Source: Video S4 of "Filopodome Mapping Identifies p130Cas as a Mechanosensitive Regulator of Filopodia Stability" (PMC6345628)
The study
The authors map where about 80 proteins linked to cell adhesion and migration sit within filopodia, mostly by structured illumination microscopy of fixed human U2OS osteosarcoma cells in which filopodia are induced by expressing myosin-X (MYO10). They use live imaging to follow some of these proteins over time.

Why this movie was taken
It follows talin-1 (TLN1), an integrin activator, in living cells, to complement the fixed-cell map. U2OS cells transiently expressing TLN1-eGFP, Lifeact-mTurquoise2 and MYO10-mScarlet were plated on fibronectin for 2 h, then imaged on an Airyscan confocal microscope at 37°C. Top row: merge, TLN1 green, F-actin (Lifeact) magenta. Bottom row: TLN1 alone in grey. MYO10 is not among the labelled channels. Left: wider field; right: the yellow-boxed region magnified. The printed clock runs from 01:00 to 33:00, read as min:s; with 65 frames this gives about 30 s per frame (interval not stated for this movie). Scale bar 20 µm (left panels).

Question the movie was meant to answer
Where is TLN1 within filopodia, and does its distribution change over time or differ between filopodia that behave differently?

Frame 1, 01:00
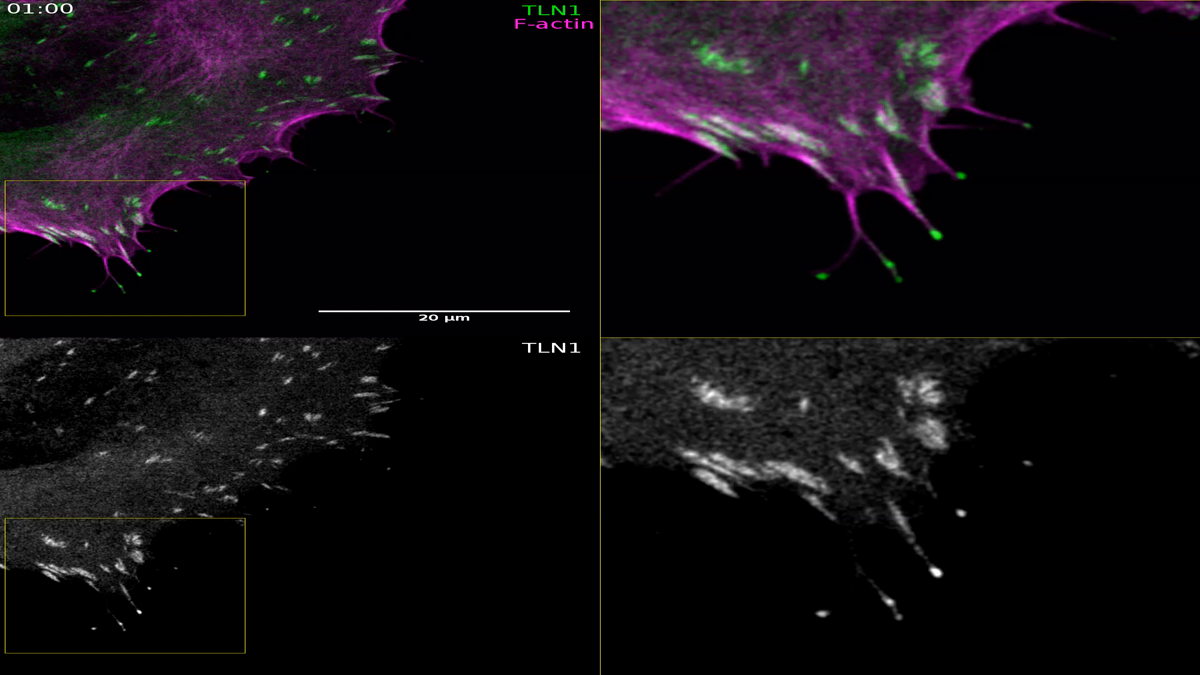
This U2OS cell is gripping fibronectin through two kinds of talin-containing site: focal adhesions under its body and small clusters at the tips of its filopodia. Each filopodium is a bundle of parallel actin filaments, and MYO10, overexpressed here but not shown, walks along the bundle toward the tip. MYO10 is known to bind integrins through its FERM domain. Talin's own FERM-type head binds the β-integrin tail and switches the receptor on, while its rod links it to actin, so talin at a tip could let the filopodium hold matrix ahead of the cell edge.

Already at 01:00, TLN1 forms compact spots at the ends of most filopodia in the magnified region, with little along most of the shafts. One forked filopodium carries TLN1 on both branches, with two neighbouring spots near the end of one. The thickest filopodium also has a TLN1 streak along its proximal shaft, perhaps an adhesion forming there. A thin filopodium further along the edge has actin but no clear TLN1 tip, so the structures differ from the start. Elongated, actin-associated TLN1 plaques behind the edge are mature-looking focal adhesions.

The spots show where talin is, not whether integrins are active. The movie can test whether tip talin persists, and whether filopodia with it outlast those without.

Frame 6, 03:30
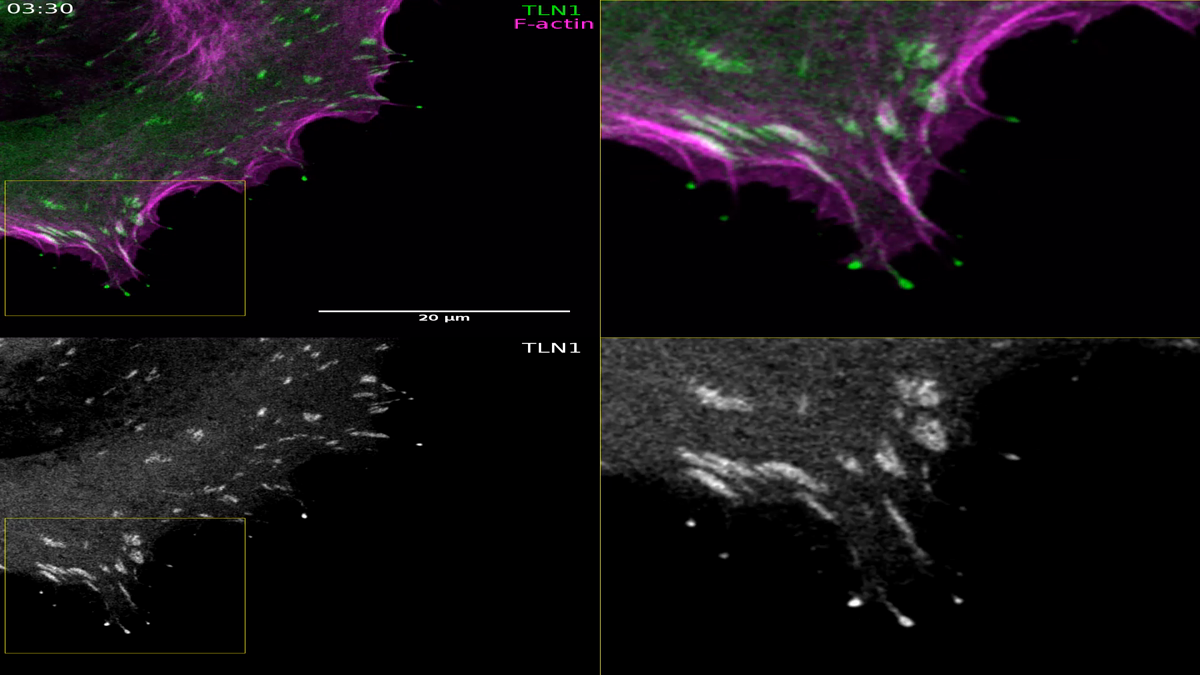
The cell is spreading by filling the gaps between its filopodia with a thin actin-rich sheet, probably a branched, Arp2/3-driven network. By 03:30 this veil has engulfed most of the shafts of the thick and forked filopodia, while the focal adhesions behind the edge barely move, so the edge is advancing past anchored sites. The talin streak on the thick filopodium also stays in place as its bright tip spot fades, supporting the earlier idea of a shaft adhesion.

Tip talin is mobile and does not guarantee survival. The fork's branches swing sideways and shorten with their talin spots, suggesting weak or released grip, and the neighbouring talin-tipped filopodium is lost by about 02:00. The thin filopodium without a clear talin tip disappears by about 02:30. New talin spots then appear ahead of the edge, there and elsewhere along the cell, probably on new filopodia whose shafts are too faint to follow. Talin can therefore reach tips within a minute or so.

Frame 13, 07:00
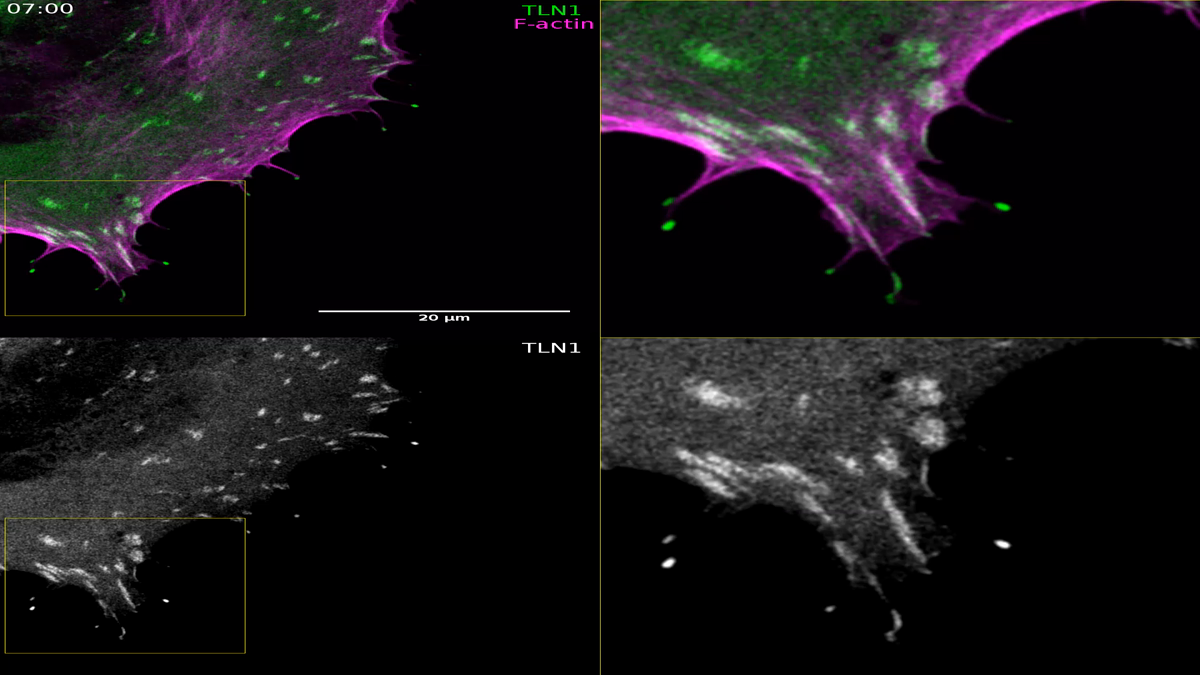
The spreading veil proves transient. It swells until about 04:30, overtaking the thick and forked filopodia as the last bright talin cluster at the point disperses. From 05:00 it draws back, returning roughly two-thirds of the gained area by 07:00 and leaving concave, actin-rich arcs strung between protruding points. Such arcs usually reflect contractile, probably myosin II-loaded, actin pulling against fixed anchors. The focal adhesions behind the edge scarcely move, so they are likely anchors.

Actin shafts become visible leading to two talin spots on the left flank, supporting the earlier guess that spots ahead of the edge mark filopodium tips. From 05:00 one tip stays within about 0.4 µm as its curved shaft straightens, as if tensioned against a gripped tip; the other swings about 2 µm to lie beside it. Talin tips thus differ in grip.

At the cell's point, a talin streak develops along a proximal shaft from 05:00, another candidate shaft adhesion. Beyond it, a talin tip reaches far out at 06:30, but by 07:00 talin lies along a bent, shorter end, probably a filopodium buckling as it retracts.

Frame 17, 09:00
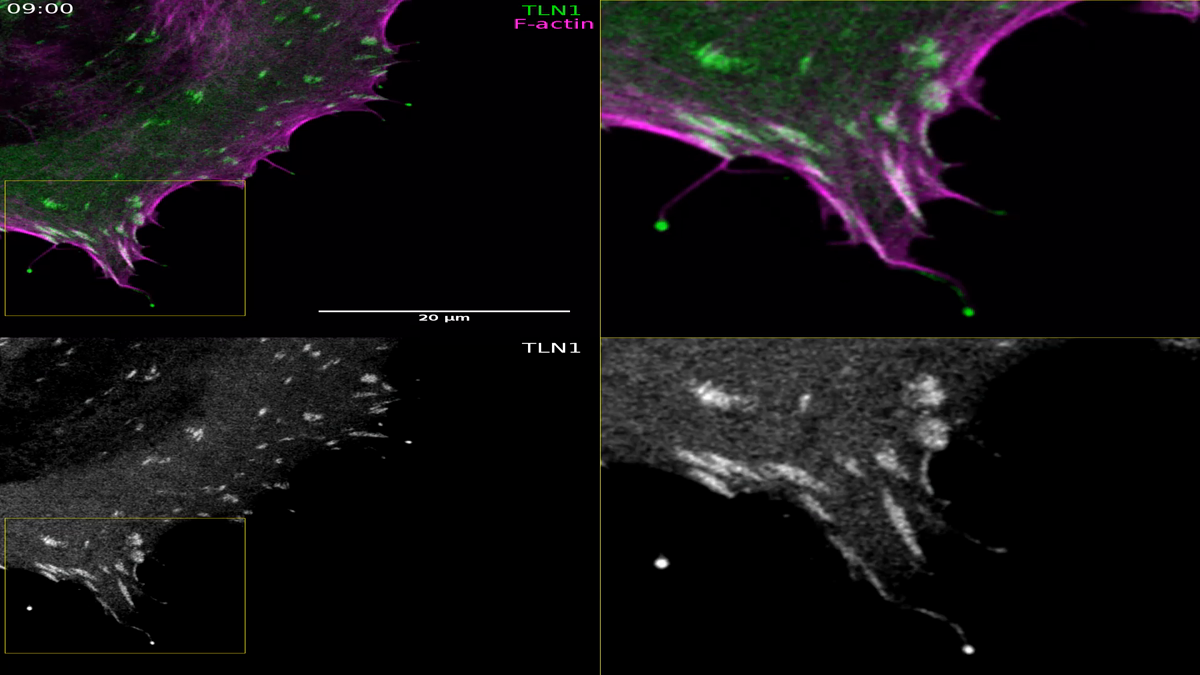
Tip talin here seems to mark filopodia in two mechanical states: one held at its end, the others free to sweep. On the left flank, the stable filopodium keeps a compact TLN1 spot almost in place, as it has since 05:00, while its broad actin base narrows to a thin shaft. The tip beside it is gone as a separate spot by 07:30, lost or merged. A still tip as the base remodels fits integrin-mediated grip on fibronectin, although talin alone cannot prove it.

At the cell's point, the bent end straightens by 07:30, reaches out to one side at 08:00, crumples into a talin clump at 08:30, then extends several micrometres away on the other side by 09:00. If this is one filopodium, my earlier "buckling as it retracts" was only a brief phase. Its base stays by the persistent talin streak, which probably acts as a pivot. Some TLN1 now trails along its distal shaft. The right-hand filopodium's tip also wanders, and its talin fades to a weak smear.

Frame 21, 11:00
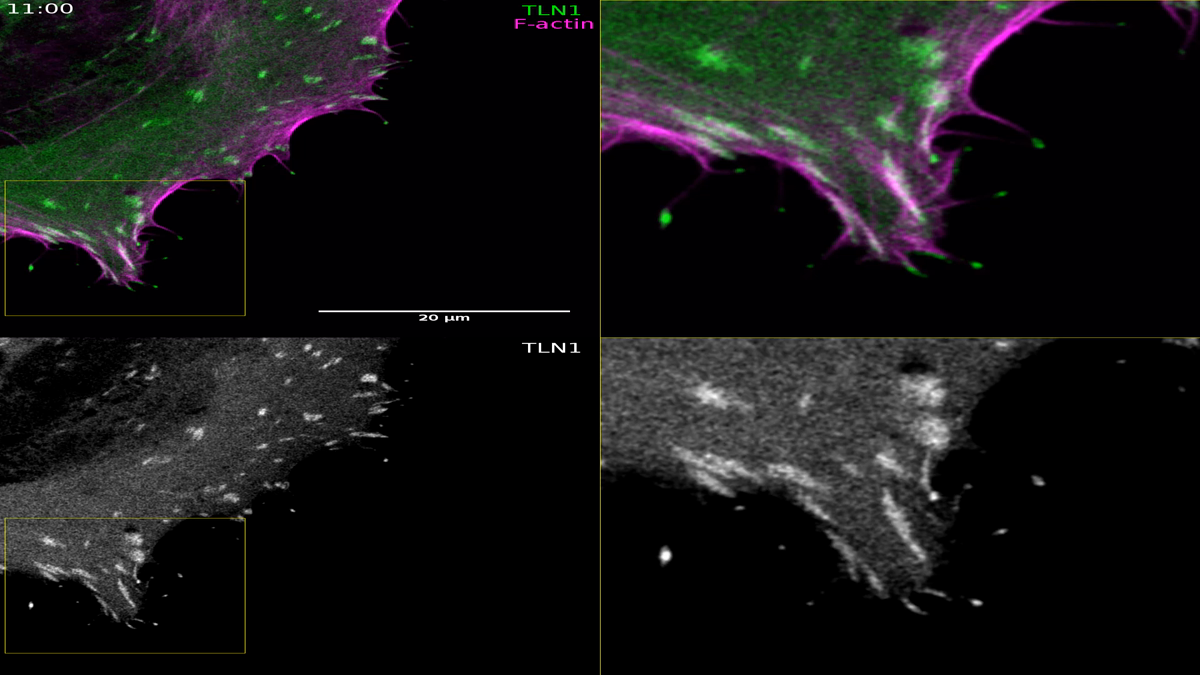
The cell's point is replacing one long, ungripped filopodium with several short ones, while the held filopodium on the left flank persists. The long filopodium collapses by 09:30, its distal talin gathered into a comet-like clump, and by 10:00 talin sits in a hook at the point. The terminal talin had therefore not secured the tip, perhaps because its integrins had not engaged fibronectin firmly. A thin talin-tipped filopodium probes outward at 10:30 and is gone from that position by 11:00, when other short, talin-bearing protrusions surround the point.

On the right flank, a small actin veil swells around 10:00–10:30, then withdraws, leaving spikes, two with detached-looking talin spots ahead that are probably tips on faint shafts. The earlier veil cycle thus recurs locally.

The left filopodium's tip stays within about 0.1 µm until 10:30, then its talin elongates toward the cell by 11:00. Long stillness is compatible with grip, but grip is inferred here only from the stillness, so the two cannot confirm each other. The shaft adhesion at the point also persists. Tip talin alone does not separate lasting from short-lived filopodia.

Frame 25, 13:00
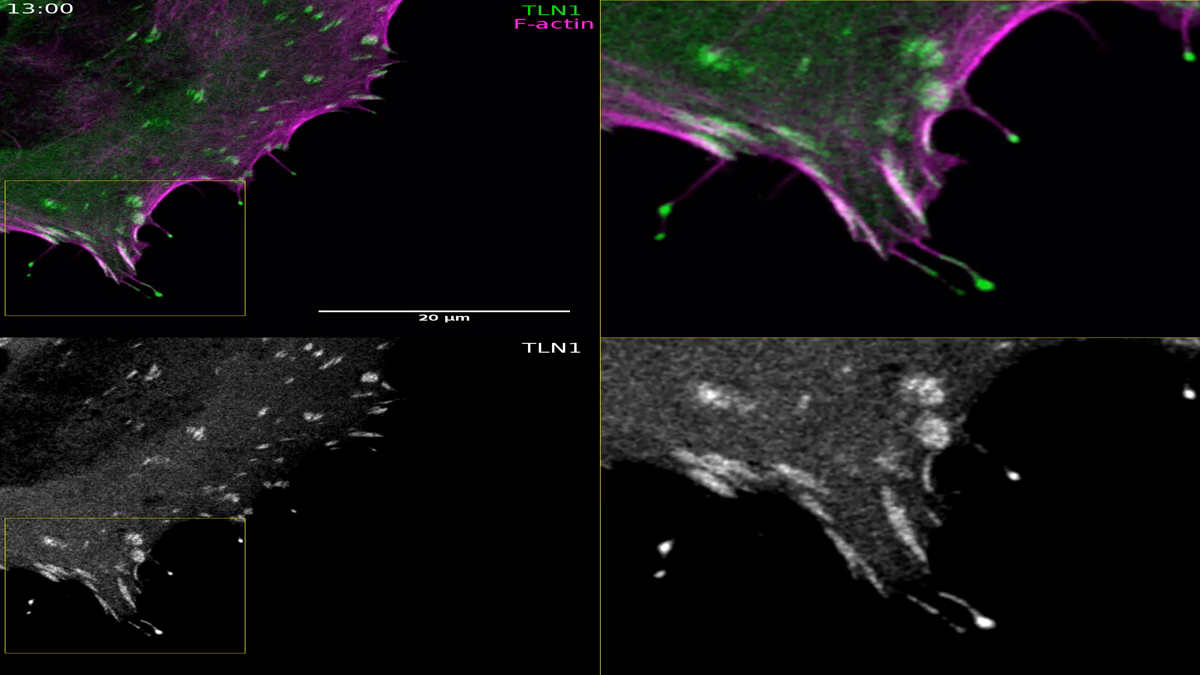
The cell's point is consolidating its many short probes into a few longer filopodia, and one of these may be starting to grip. By 12:00 two filopodia extend from the point. The longer one's tip then moves only about 0.4 µm in a minute as its TLN1 brightens into a comet-shaped cluster, and by 13:00 talin also lines its curved distal shaft. This fits talin building up at a newly engaged tip, but such brief stillness cannot prove grip. The shorter one swings as its tip talin weakens, and by 13:00 a similar filopodium with beaded shaft talin lies alongside the longer one.

On the left flank, most talin leaves the held tip for a place further back on the shaft. The TLN1 spot stretches and splits at 11:30. By 12:00 the main cluster lies about 0.6 µm closer to the cell, while a small spot remains at the old tip site, then about 0.4 µm beyond it at 13:00. Talin is probably slipping rearward, perhaps with flowing actin, and leaving a remnant at the end, although a neighbouring tip could also supply the small spot. The kinked base loses a side branch and straightens, consistent with tension. The point's shaft adhesion and the focal adhesions persist.

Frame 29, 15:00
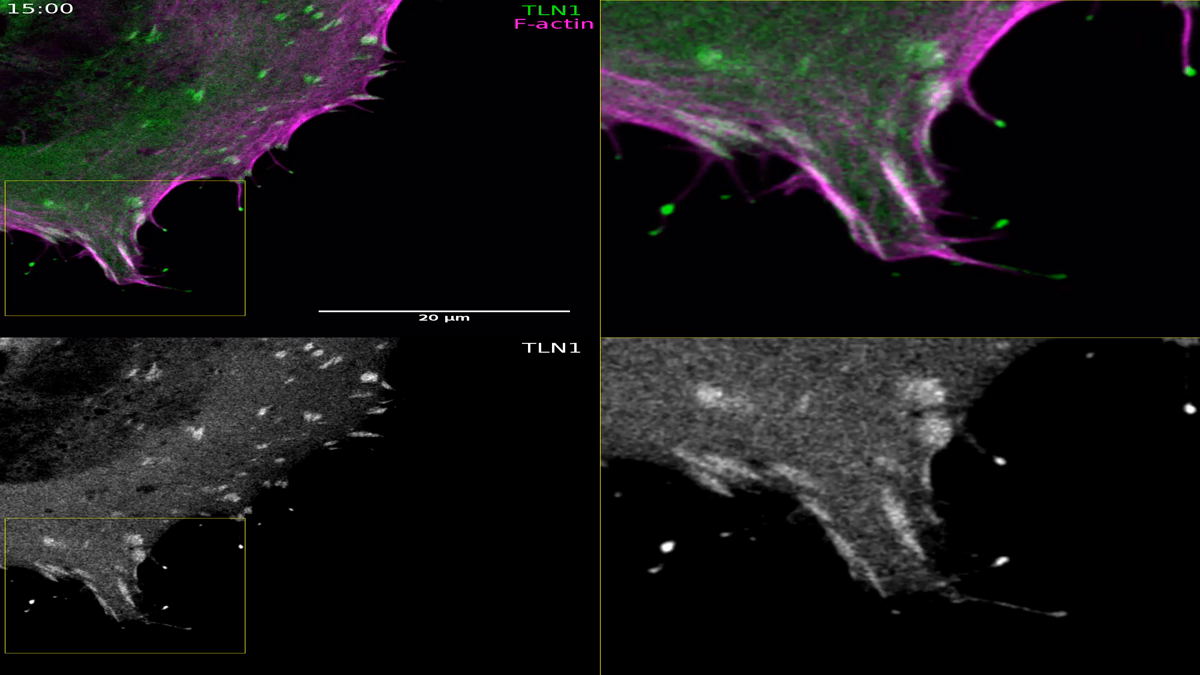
The cell's point is again dismantling its probes, so my suggestion that the longer filopodium was starting to grip looks wrong. At 13:30 TLN1 brightens along both shafts, but by 14:00 an actin veil has advanced around their bases and talin is packed into a dense rod. This becomes a loop around actin at 14:30, probably a shaft buckling as it is pulled back, and is gone by 15:00. A thin filopodium then reaches almost 4 µm out with only weak talin, so strong tip talin is not needed for rapid extension. Short actin spikes and another talin-bright tip appear beside it.

On the left flank, actin links the two talin spots, so they probably belong to one filopodium. The outer spot stays within about 0.1 µm of the original tip site through 14:30, while the main cluster slides roughly 0.6 µm further inward at 14:00–14:30 and returns by 15:00. If either spot is gripping, it is more likely the small end spot; the bright cluster moves along or with the shaft. By 15:00 the end spot too has shifted outward by about 0.4 µm. The focal adhesions largely persist.

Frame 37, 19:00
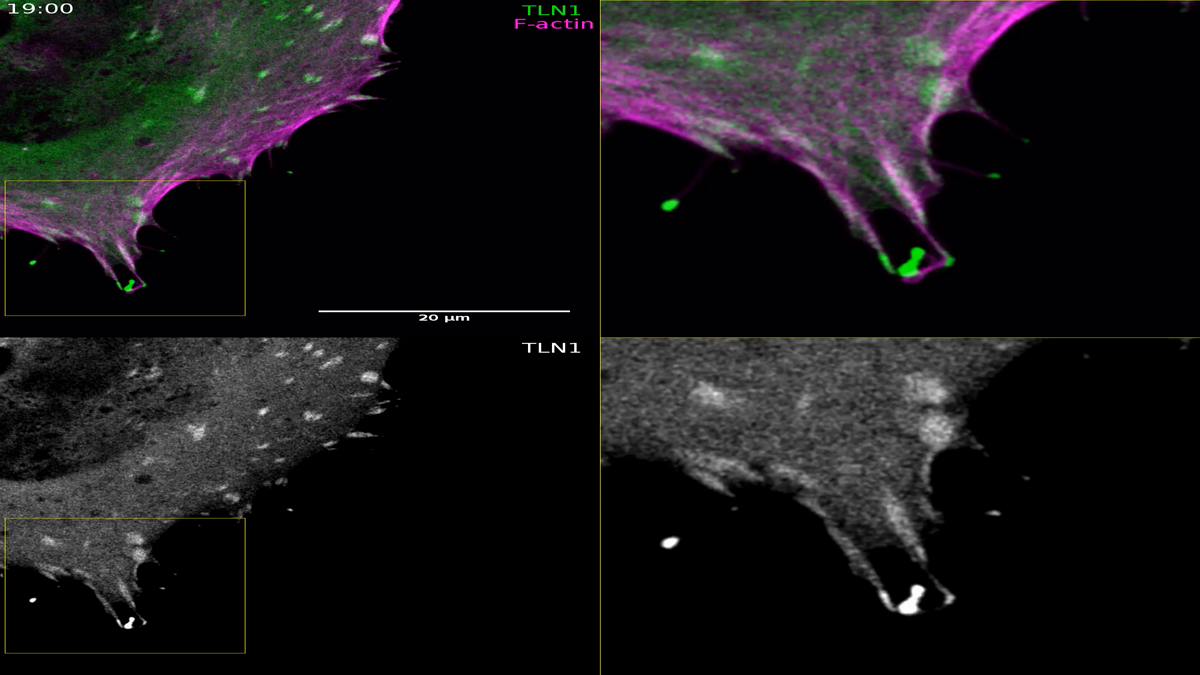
The amount of talin at a tip again fails to predict which filopodia last. The long filopodium at the cell's point gains a bright TLN1 tip by 15:30, but by 16:30 it has swung to point straight out from the cell, with talin in a lobed clump. It hooks at 17:00, its talin-rich distal half folds back at 17:30, and by 19:00 a dense talin mass lies beside an actin strand between two prongs. The shaft probably buckled, concentrating its talin as it was reeled in, so the mass need not be a new adhesion. The prongs continue the point's talin streaks, and the edge between them has withdrawn, as if pulled back between anchored bundles.

On the left flank, the outer spot moves about a micrometre out at 15:30, bends aside at 16:00 and fades by 17:00; the actin stub beyond the main cluster then shortens until the cluster is again terminal by 19:00. The cluster settles about 0.6 µm nearer the cell than the original tip site and stays there, so the filopodium outlasts loss of its end spot.

The upper right-flank filopodium, talin-tipped since 11:00, draws in, curls and loses its talin by 18:30, while another right-flank shaft carries talin at its tip by 19:00.

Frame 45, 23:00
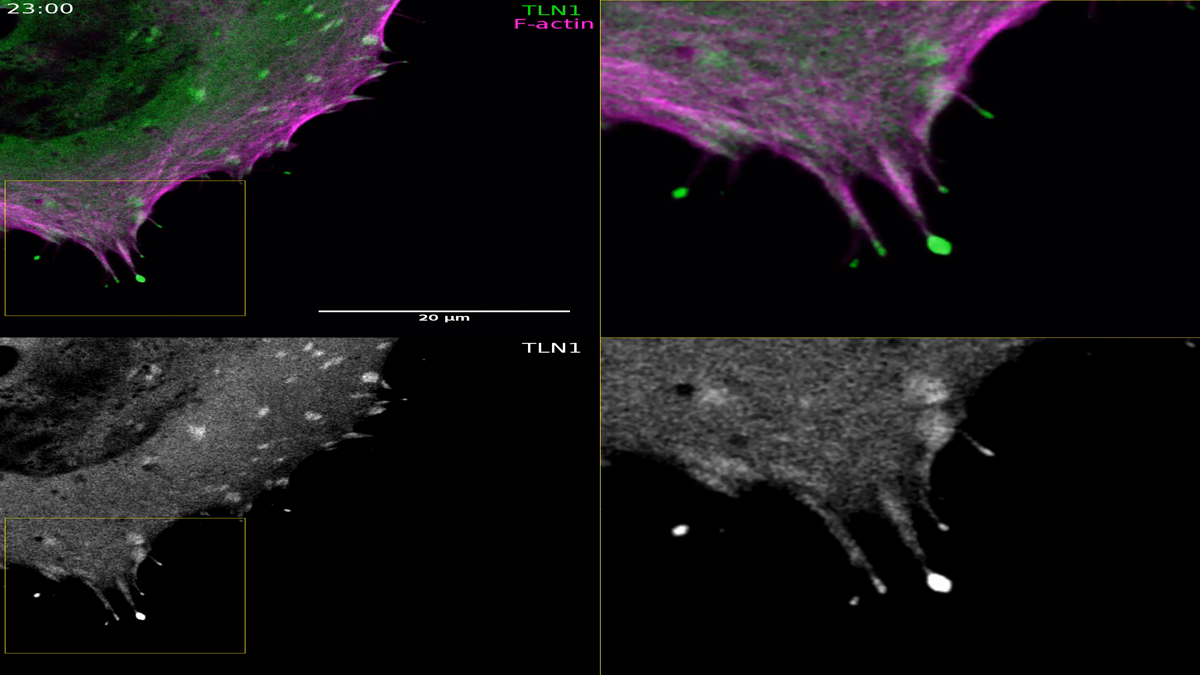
The cell's point settles after its collapse, storing the reeled-in talin as a large bulb at one prong's tip. The mass condenses there by 19:30 and by 20:30 is a smooth TLN1 bulb just under a micrometre long, which then barely moves through 23:00. It keeps a weak Lifeact signal that falls by almost half between 20:00 and 23:00, whereas the left-flank talin tip has almost none. Actin is probably disassembling gradually as the collapsed filopodium is absorbed, leaving talin with membrane and perhaps integrins. Stillness is weak evidence of grip here, because the short prong, braced by its shaft adhesion, may simply hold the bulb.

The neighbouring prong keeps a weaker talin tip and by 22:30 sends out a thin side filopodium, which bends and shortens by 23:00. A right-flank filopodium also draws back, by about 1.7 µm between 20:00 and 22:30, its tip talin spreading along the distal shaft.

On the left flank, the held tip creeps about half a micrometre inward, mostly before 21:30, then stops with its talin still compact. This suggests grip that slips and re-engages under tension, rather than a fixed anchor.

